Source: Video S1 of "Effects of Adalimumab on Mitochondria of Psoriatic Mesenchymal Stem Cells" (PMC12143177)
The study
The authors isolate mesenchymal stem cells (MSCs) from skin biopsies of psoriatic patients and healthy people, treat some patient cells with the anti-TNF-alpha antibody adalimumab, and compare mitochondrial shape and function with and without hydrogen peroxide (oxidative stress) or LPS (inflammatory stimulus).

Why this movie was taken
It belongs to the live-imaging comparison of the cell groups under stress. According to its caption it shows MSCs from healthy skin (controls) treated with H2O2 (200 µM in the methods) for 1 h. The single grey panel is label-free 3D holotomography (Nanolive, 60X): brightness reports refractive index, not a fluorescent marker. A mito-cherry fluorescence version is a separate video. Each frame is a maximum-intensity z-projection, every 2 min; the printed clock runs from 0 to 76 min. Scale bar 10 µm. The exact moment of H2O2 addition is not stated. The frames carry no cell-group label, so the cell type rests on the caption.

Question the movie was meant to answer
Do the mitochondria and overall appearance of control MSCs change during H2O2 exposure, and if so, how and when?

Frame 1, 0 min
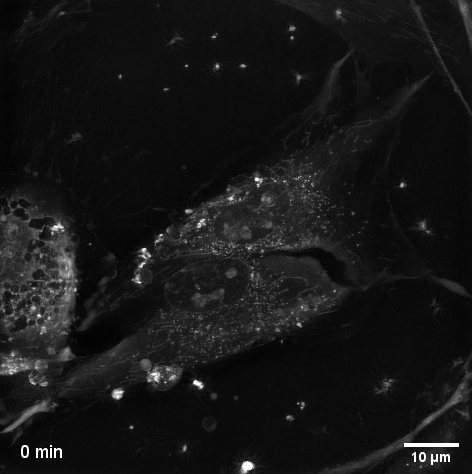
Two spread mesenchymal stem cells (healthy-skin controls, according to the caption) lie side by side on the substrate, each with a large oval nucleus and prominent nucleoli. Mitochondria in such cells normally form filaments that move, fuse and divide while making ATP. H2O2 crosses membranes, partly through aquaporins, and oxidises thiols and lipids; peroxidases and catalase remove it. If it outpaces that defence, mitochondria can fragment, as 200 µM H2O2 causes in cardiac and osteosarcoma lines (PMC6272060), and the cell may round up, bleb or die. The movie tests how far control cells resist this.

At clock zero the central pair look intact: the lower cell's nuclear envelope is a smooth outline, and thin, separate threads run through the peripheral cytoplasm and the upper cell's extensions. Most of these threads are mitochondria, because they coincide with mito-cherry in the separate video of the same cells. Dense puncta around the nuclei are probably lipid droplets, which also give a strong refractive-index signal (PMC6922317), perhaps with some lysosomes. The upper cell's two pointed arms reach toward a third, flat cell with its own fine threads.

The neighbour at the left is in a different state: its thick, dense body is packed with low-index, probably fluid-filled vacuoles. Rounded vesicles and dense clumps along the cell margins suggest blebs or cell remnants. Because the time of H2O2 addition is unknown, this may be early peroxide injury or may predate it.

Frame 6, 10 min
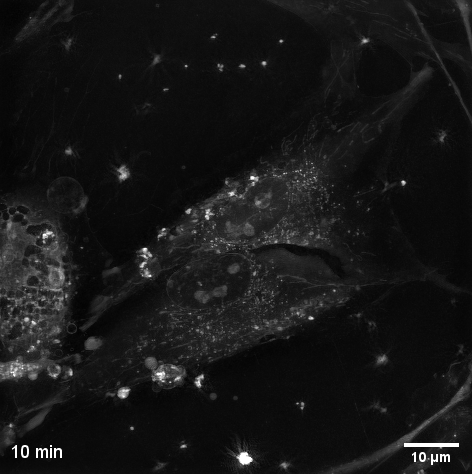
The central MSCs keep their internal organisation through these ten minutes while their edges remodel. Both nuclei stay smooth and oval with compact nucleoli, and the mitochondria remain long, separate threads that shift and bend. Either antioxidant defences are coping, or the peroxide has not acted for long enough to tell.

One of the upper cell's two arms changes from a dense, pointed process at 0 min into a broad, thin lamella by 8 to 10 min, meeting the edge of the third cell, with threads running toward it; the other arm persists. The tip is therefore spreading rather than being lost, probably by actin-driven protrusion and new adhesion. The gap between the two central cells narrows as their margins move. Motile MSCs remodel this way normally, so none of this is evidence of injury.

The vacuolated neighbour draws its margin back by about 2 µm, so it is contracting or losing adhesion while the central pair are not. A protrusion from the dense process beside its lower margin lengthens by about 6 min and looks like a separate rounded body at 10 min: either a shed bleb or the tip of a process whose stalk is too thin to see. The large pale vesicle above the neighbour drifted in from elsewhere, so it is not a new bleb of that cell.

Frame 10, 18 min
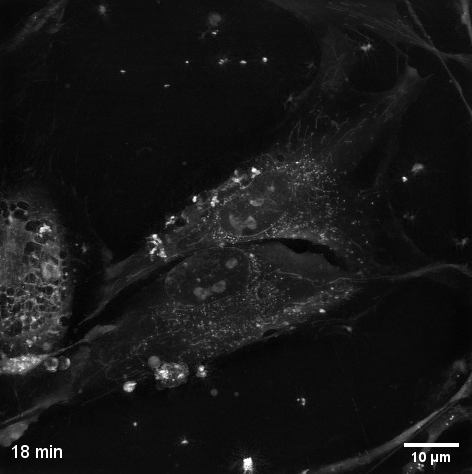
The cells are still actively remodelling their edges, so peroxide has not visibly shut down their motility. The rounded body beside the vacuolated neighbour is part of a living protrusion: from 12 min a thin stalk joins it to the dense process there, and by 18 min it has flattened into an elongated, lamella-like tip along the lower MSC. Actin-driven extension and new adhesion probably power this; a passive bleb would not be expected to spread that way. A second thin sheet with a rounded front appears just below it by about 16 min. Which cell owns these sheets is not clear.

The upper MSC draws its rear extension into a finer, tapering tail, and a clear gap opens between it and the lower cell, probably through contraction and detachment. Its two arms stay broadly spread beneath the third cell.

Both nuclei keep smooth outlines, and long mitochondrial threads persist in the upper cell's arms and the lower cell's periphery, giving no sign of general fragmentation. In the vacuolated neighbour some compartments become larger and more irregular, perhaps by swelling or fusion, although their total share of the cell changes little.

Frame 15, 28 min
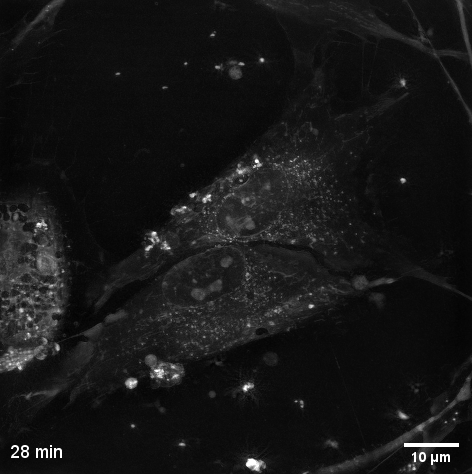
The mitochondria break up before the cells contract. At 20 min the upper cell's arms still hold thin threads many micrometres long; by 24 min, while those arms are still broadly spread, the threads are cut into short rods, curls and dots. The separate mito-cherry video of the same cells shows the same step: elongated pieces fall from about 40% to about 20% of the separate labelled objects between 20 and 24 min. Cytoplasmic crowding cannot easily explain this, because the pair have not yet lost area on that side. Fission outpacing fusion is the likely mechanism, and H2O2 at this dose fragments mitochondria and disrupts OPA1-dependent fusion in other cell lines (PMC6272060). Peroxide is therefore a plausible trigger, but light stress is not excluded, and Drp1 and OPA1 are not reported here.

Withdrawal is so far local. The lower cell's long, thin process away from the vacuolated neighbour recoils from about 20 min, its tip curling and then shortening toward the cell with mitochondria inside it; the tail on the opposite side shortens too. Actomyosin pull against weakening adhesions would explain this. The upper cell's two arms narrow late in the interval, leaving fine strands probably still anchored to the substrate or to the third cell. The gap between the central cells widens until about 22 min, then narrows, so that separation was reversible.

Both nuclei stay smooth and oval. The neighbour's vacuoles look smaller, so they show no steady swelling.

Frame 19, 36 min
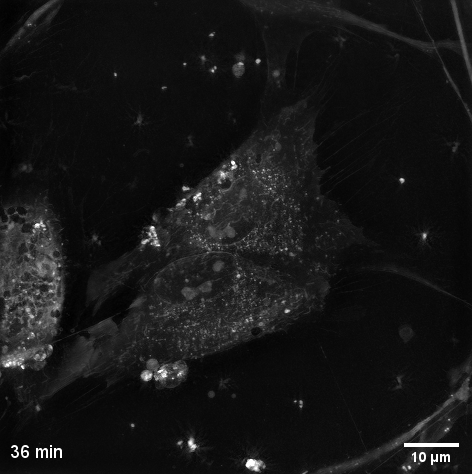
The MSCs now contract as a pair: their spread area on the side away from the vacuolated neighbour falls by about 40% within these eight minutes, after staying steady until 28 min. The lower cell's long process has mostly collapsed by 30 min, and its end is blunt by 34 to 36 min. The upper cell pulls in its side arm between 30 and 36 min, leaving a scalloped edge with fine parallel strands, very likely retraction fibres still held by adhesions. Its other arm pulls away from the third cell, which stays linked to it by a thin leg. The upper nucleus shifts about 3 µm and the lower about 1.5 µm away from the retracting ends while fixed debris stays put, so actomyosin tension is moving the whole cells. This could be rear retraction in migration or a peroxide-driven contraction; myosin IIA mediates such contraction in peroxide-treated neurons (PMC5348499), but the movie cannot separate the two.

Short, curled mitochondria fill the lower cell's shortened end and the upper cell's remaining arm, so the break-up persists as the cytoplasm draws in. Fine parallel strands over the upper nucleus carry no mito-cherry in the separate video, so they are more likely actin cables or surface folds.

The lower nucleus stays smooth, and neither cell blebs extensively. A thin sheet beside the vacuolated neighbour broadens and brightens behind a rounded front that faces the lower cell's withdrawing tail. No labelled mitochondria lie in it, so it may belong to an unlabelled cell rather than to the lower MSC.

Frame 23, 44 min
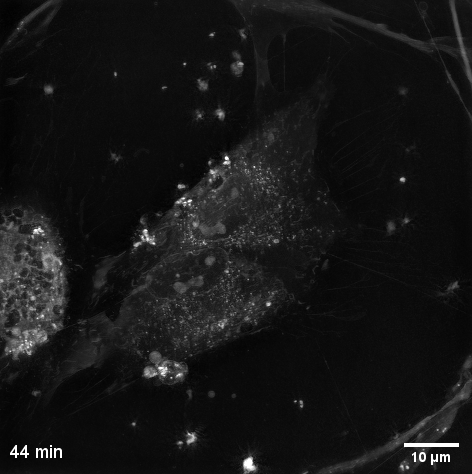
The MSCs keep losing spread area, but more slowly: the side away from the vacuolated neighbour shrinks by roughly another fifth, to about half its 28 min value. The upper cell's side arm persists to about 40 min, then retreats by 44 min. The lower cell's blunt end pulls in too, leaving long straight strands, probably retraction fibres on the substrate. Both nuclei move about 2 µm further toward the vacuolated neighbour, yet on that side the upper cell's tail also narrows, which makes simple rear retraction less sufficient. Actomyosin tension is probably outpacing adhesion and protrusion, a response peroxide can cause but not proven here. The upper cell's opposite tip still reaches outward, so its motility is not shut down.

Nucleoli stay compact. The lower nuclear outline is fainter, perhaps only from a change in cell height or focus. Mitochondria remain short and curled between the nuclei and in the upper cell's tail, and the separate mito-cherry video shows more round pieces among them but no uniform conversion into spheres.

The sheet beside the vacuolated neighbour loses part of its sharp outer edge, and curved threads appear in it. They carry no mito-cherry, so they are not the lower MSC's labelled mitochondria; membrane ruffles, or mitochondria of an unlabelled cell, fit better.

The vacuolated neighbour rounds its lower corner. Its vacuoles change shape, but their total share of the cell stays about the same, so there is no net swelling or recovery.

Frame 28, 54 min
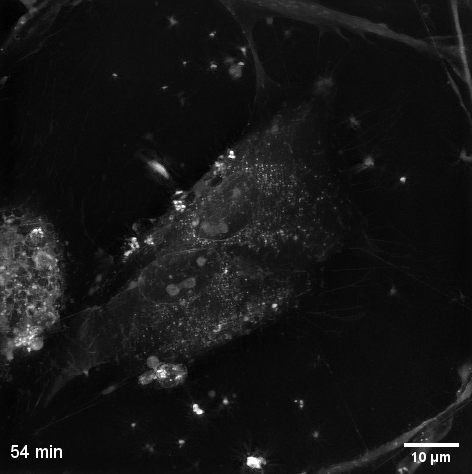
The contraction stops: the pair's free side neither shrinks nor spreads appreciably, and the nuclei slow, the lower moving about 1 µm further toward the vacuolated neighbour and the upper about half that. Tension and adhesion are now probably in balance.

On the neighbour's side, the thin sheet closes the notch between itself and the lower MSC by 52 to 54 min, so that the two look like one lamella. Actin-driven spreading probably closes the gap, but which cell spreads is uncertain. The sheet still lacks the mito-cherry-labelled mitochondria that fill the lower MSC up to its border, and its curved threads at 48 to 52 min are unlabelled. An overlapping lamella of an unlabelled cell is the likelier reading; a very thin, mitochondria-free front of the lower MSC remains possible. The upper cell's tail toward the neighbour breaks into faint patches, while its opposite tip thickens into a dense point.

The lower nuclear outline is crisp again, so its earlier fading was not lasting damage. Threads in the upper cell's arm are hard to see among abundant puncta, probably lipid droplets. The separate mito-cherry video shows that the mitochondria there are short rods and dots, about a third or more of the separate pieces being nearly round, so the fragmented state persists.

The neighbour draws its margin back by about 1 µm and its cytoplasm looks finely foamy; rounded bodies, probably blebs, appear at its lower margin from about 50 min.

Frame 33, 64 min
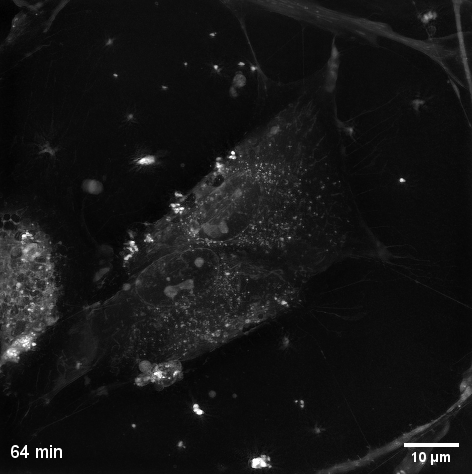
The upper MSC is protruding again, which argues against steady, irreversible peroxide-driven contraction, but the recovery is small: by 64 min the pair have regained only about a tenth to a sixth of the area lost on their free side. The upper cell's far tip advances roughly 6 to 7 µm toward the third cell's process, mostly by 60 min, then narrows to a dense point that touches or nearly touches it. A second corner reaches out at the former side arm, and concave edges span these corners. Actin protrusion probably forms new adhesions, perhaps reusing old retraction fibres, while cortical tension curves the free edge between them. The nuclei barely move.

The sheet beside the vacuolated neighbour keeps a tapered tip and stays closely apposed to the lower cell. On one of the old retraction fibres just below the lower MSC, a small dense swelling persists, a possible starting point for new outgrowth.

Short, separate rods in the upper cell's thin arm become easy to see from about 58 to 60 min as the arm spreads and flattens. Most coincide with mito-cherry in the separate video, so they are mitochondria, still much shorter than the threads at the start. Both nuclei keep smooth outlines.

The vacuolated neighbour draws its margin back by just under 1 µm and stays foamy. Some rounded bodies at its lower margin become less distinct, so any blebbing there is dynamic rather than steadily worsening.

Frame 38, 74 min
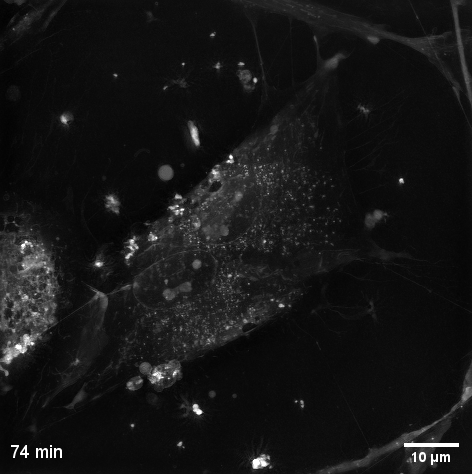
The lower MSC sends out a new process toward the vacuolated neighbour's side: from 66 min the swelling on the old retraction fibre below it lengthens, its front advances roughly 5 µm, and it broadens into a branching tip by 72 to 74 min. Labelled mitochondria reach into it in the separate mito-cherry video, so it belongs to this cell, and it probably reuses the adhesions that the retracted tail left behind.

Alongside, the sheet beside the neighbour gathers its border into a dense peak and ridge by 66 min, with short filopodium-like spikes from about 66 to 68 min. This is probably a membrane fold under actomyosin tension, held along a strand that runs from the neighbour across the peak to the lower MSC. The fold may belong to the unlabelled overlapping cell, since almost no labelled mitochondria lie within the sheet. The upper cell's far tip pulls back 2 to 3 µm and swings aside, leaving a thin strand to the third cell, while its other corner thickens and extends. Protrusion and retraction thus run side by side.

Both nuclei barely move and keep their outlines. Short rods, mostly mitochondria, remain visible in the upper cell's arm, some slightly longer and curved; the mito-cherry video likewise shows short pieces, with at most slight re-elongation. The low-index pocket at the lower cell's edge, present since the first minutes, keeps its size of about 2 µm, and the one beside the upper nucleus becomes more irregular. Neither is evidence of new injury. The neighbour's vacuoles look coarser, with little change in their total share.

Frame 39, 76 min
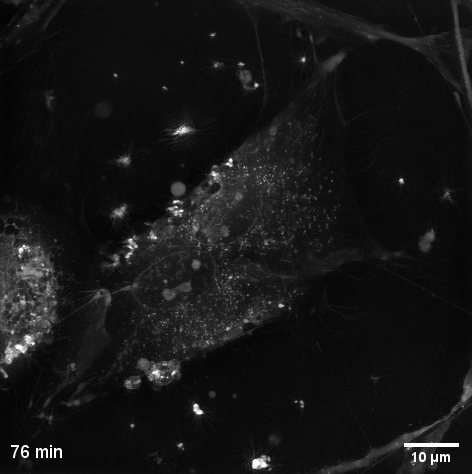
The central MSCs end the recording attached and under tension, with no abrupt injury in these last two minutes. The fold beside the vacuolated neighbour rounds into a small loop, and its fine spikes point more directly at that neighbour, while the strand between them persists; actin remodelling against anchored adhesions probably explains this. The lower cell's new process nearby stays extended with a frayed, fan-like tip, and labelled mitochondria reach close to its end in the separate mito-cherry video, so this cell is still building a protrusion. The upper cell's far tip stays dense and extended, and both low-index pockets remain without clear growth.

Both nuclei and their nucleoli keep their shape and position. The neighbour shows sharper vacuoles at its upper margin, with no lysis.

Over 76 min, then, the central pair survive as attached cells: they contract, then partly respread, without rounding up or extensive blebbing. Their mitochondria are less resistant. The long filaments seen until 20 min have not returned by 76 min, and short rods and rounded pieces remain, at most slightly lengthened. The cells therefore tolerate the exposure in shape and attachment but not in mitochondrial form, and nothing here reports whether ATP production or membrane potential is kept.

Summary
Mesenchymal stem cells spread by balancing actin-driven protrusion and adhesion against actomyosin tension, while filamentous mitochondria supply ATP and peroxidases and catalase limit peroxide damage. Up to 20 min the central pair remodel their edges, keep smooth nuclei and hold long mitochondrial threads. Between 20 and 24 min these threads break into short rods, curls and dots, while the arms that contain them are still spread. From 28 to 44 min the pair then contract, losing about half their spread area on the side away from the vacuolated neighbour, mostly by 36 min, and leaving probable retraction fibres. Contraction stops by about 54 min. By 64 min the upper cell reaches out at two corners, but only about a tenth to a sixth of the lost area returns, and from 66 min the lower cell grows a new process along an old retraction fibre. The lower nucleus ends about 5 µm nearer the vacuolated neighbour, while fixed debris stays put. Neither central cell rounds up or blebs extensively. The neighbour is vacuolated from 0 min, and its vacuoles keep changing shape without a lasting change in their total share of the cell.

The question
Yes, both mitochondria and overall appearance change. The long threads of 0 to 20 min are fragmented by 24 min and remain short at 76 min. In the arms this is visible without a label, and the separate mito-cherry video of the same cells confirms it: elongated pieces fall from about 40% to about 20% of separate objects at 20 to 24 min, nearly round pieces are most common around 48 to 60 min, and re-elongation afterwards is slight. Because fragmentation begins before the area loss, crowding or focus is not a sufficient explanation. Overall shape changes next, by contraction from 28 to 44 min and a small respreading later, with nuclei intact and cells attached throughout. Peroxide is a plausible cause, since 200 µM H2O2 fragments mitochondria in other cell lines (PMC6272060), but neither video has an untreated comparison or a known addition time, so light stress and, for the contraction, ordinary motility are not excluded. Mitochondrial function is not reported.

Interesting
First, mitochondrial break-up precedes cell contraction by roughly 4 to 8 minutes. Fragmentation might help to trigger contraction, through lost ATP, calcium or local oxidants, or both might follow one peroxide signal at different speeds. I am confident of the order in this one field, not of the link. A Drp1 inhibitor, a ROCK inhibitor, a cytosolic peroxide sensor and vehicle controls would test it.

Second, attachment and motility recover in part while mitochondria stay short. Peroxide may have been consumed, with refusion slower than actin recovery, or fusion may be blocked, for example by OPA1 cleavage. Longer imaging after washout, a membrane-potential dye and OPA1 blots would separate these.

Third, the neighbour's vacuoles persist without visible lysis. They could be macropinosomes or swollen endolysosomes. A similar vacuolated cell appears in the paper's LPS-treated control video, so vacuoles are not specific to peroxide and may predate treatment. Pre-treatment imaging, fluorescent dextran, LAMP1 and a viability dye would help.

Fourth, the thin sheet between this neighbour and the lower MSC, with its folded border and connecting strand, lacks the labelled mitochondria of the lower MSC, so it may be an overlapping unlabelled cell. The strand is probably a retraction fibre; a nanotube is speculative. A membrane dye and z-sections would settle both.

